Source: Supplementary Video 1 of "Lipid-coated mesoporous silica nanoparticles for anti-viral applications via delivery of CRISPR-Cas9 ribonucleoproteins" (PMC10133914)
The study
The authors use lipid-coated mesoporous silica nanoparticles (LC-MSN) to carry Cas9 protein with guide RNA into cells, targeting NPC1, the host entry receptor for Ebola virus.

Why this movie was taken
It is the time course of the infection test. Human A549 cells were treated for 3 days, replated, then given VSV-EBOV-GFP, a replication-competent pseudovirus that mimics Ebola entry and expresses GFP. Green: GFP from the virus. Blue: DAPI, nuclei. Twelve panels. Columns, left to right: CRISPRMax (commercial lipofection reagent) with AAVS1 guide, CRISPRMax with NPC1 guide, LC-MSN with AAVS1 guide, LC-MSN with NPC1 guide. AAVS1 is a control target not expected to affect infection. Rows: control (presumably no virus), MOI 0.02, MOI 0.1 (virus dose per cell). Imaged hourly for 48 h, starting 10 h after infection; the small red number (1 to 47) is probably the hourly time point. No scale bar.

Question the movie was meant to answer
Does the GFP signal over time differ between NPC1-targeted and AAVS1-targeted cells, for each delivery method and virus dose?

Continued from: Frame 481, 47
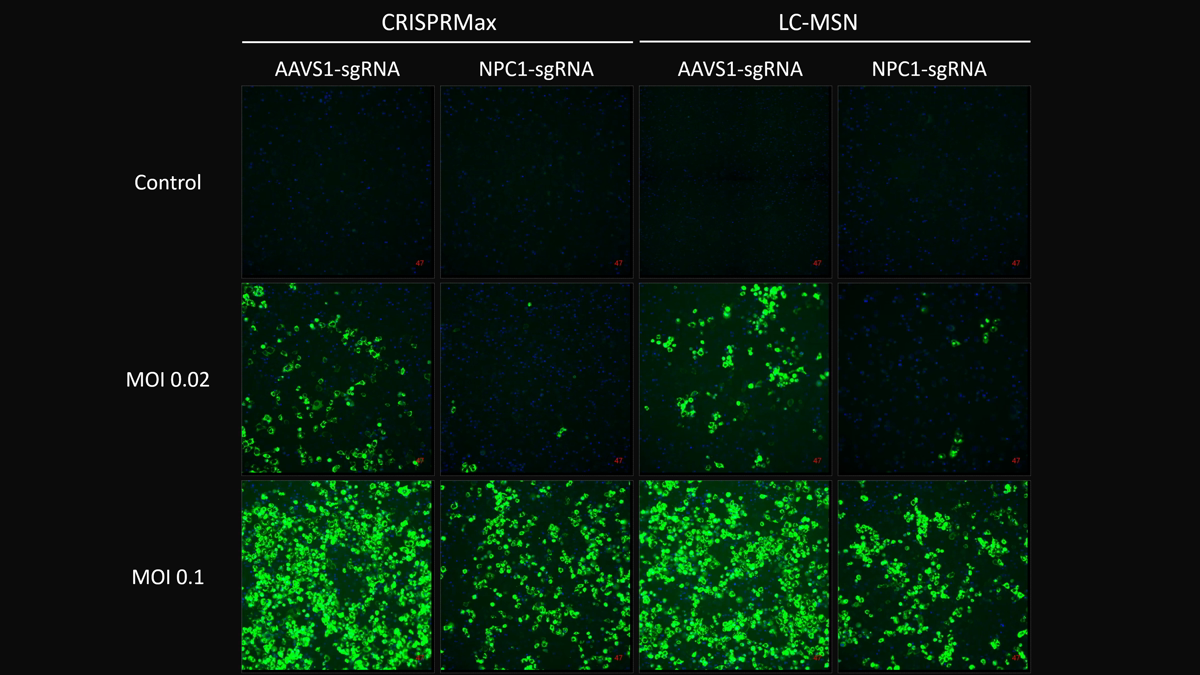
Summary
Ebola glycoprotein carries this virus into endosomes, where it must bind NPC1 before fusion; the VSV polymerase then makes viral mRNA and GFP. Progeny need NPC1 again in each new cell, so losing it should limit both first infections and later rounds. At about 10 h after infection (clock 1), only scattered A549 cells are positive. By 21 h (clock 12), AAVS1 cells at MOI 0.1 form growing foci, while NPC1-treated wells have fewer positives. By 33 h (clock 24), virus has reached much of both AAVS1 monolayers, and by 50 to 56 h (clocks 41 to 47) GFP levels off at a little over half of the field, with GFP-dark gaps that still hold nuclei. NPC1-treated wells also accumulate infected cells but keep wider GFP-negative areas, probably edited cells among others with residual receptor. At MOI 0.02, clear spread starts later: clusters are evident in LC-MSN/AAVS1 by 33 h, CRISPRMax/AAVS1 expands most after 38 h and is still spreading at the end, and NPC1 wells change little. Uninfected controls show no rise.

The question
Yes, GFP rises less in NPC1-targeted than in AAVS1-targeted cells, with either carrier and at both doses. At MOI 0.1 GFP covers about 10% of each NPC1 field at clock 24 against 26 to 30% in AAVS1, and 26 to 30% against 52 to 59% at clock 47. Between clocks 12 and 24, however, GFP area grows about six- to eightfold in all four wells, so at this dose the gap mainly reflects fewer or later early infections. At MOI 0.02 spread itself is weaker: from clock 24 to 41 NPC1 wells grow about threefold, LC-MSN/AAVS1 over fourfold and CRISPRMax/AAVS1 about elevenfold. The movie answers the direction of the effect clearly but its size only partly: each condition has one field, no replicates, and uneven starting cell density. It shows neither editing nor NPC1 protein, so receptor loss is inferred. LC-MSN/NPC1 keeps wider negative areas at MOI 0.1, but the carriers cannot be ranked.

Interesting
First, spread has two patterns at MOI 0.02. Between clocks 24 and 35, new GFP in LC-MSN/AAVS1 lies mostly beside infected cells, while about half of that in CRISPRMax/AAVS1 is farther away; the contrast fades by clock 41. Progeny carried in medium could explain the scatter (moderate confidence). A methylcellulose overlay or neutralizing antibody added after entry should suppress distant infections.

Second, GFP-negative cells persist beside productive foci in NPC1 wells, and to a lesser extent in AAVS1 wells at the plateau. The persistence is clear; its cause is uncertain. They may lack NPC1, interferon from infected neighbours may protect them, or some may be dying. Sorting and genotyping GFP-negative cells, restoring NPC1, blocking JAK signalling, and challenging with virus bearing VSV-G, which does not need NPC1, would separate these.

Third, some infected cells stay bright for a long time: the group at the lower edge of CRISPRMax/NPC1 at MOI 0.02 is clear from clock 15 to 47, about 32 h. In Vero cells, cells producing a similar virus had died by 33 h after inoculation (PMC7544041). Infected cells may survive unusually long, or dying cells may retain GFP (low confidence). Single-cell tracking with a membrane-integrity dye, a caspase reporter and virus titres would test this.

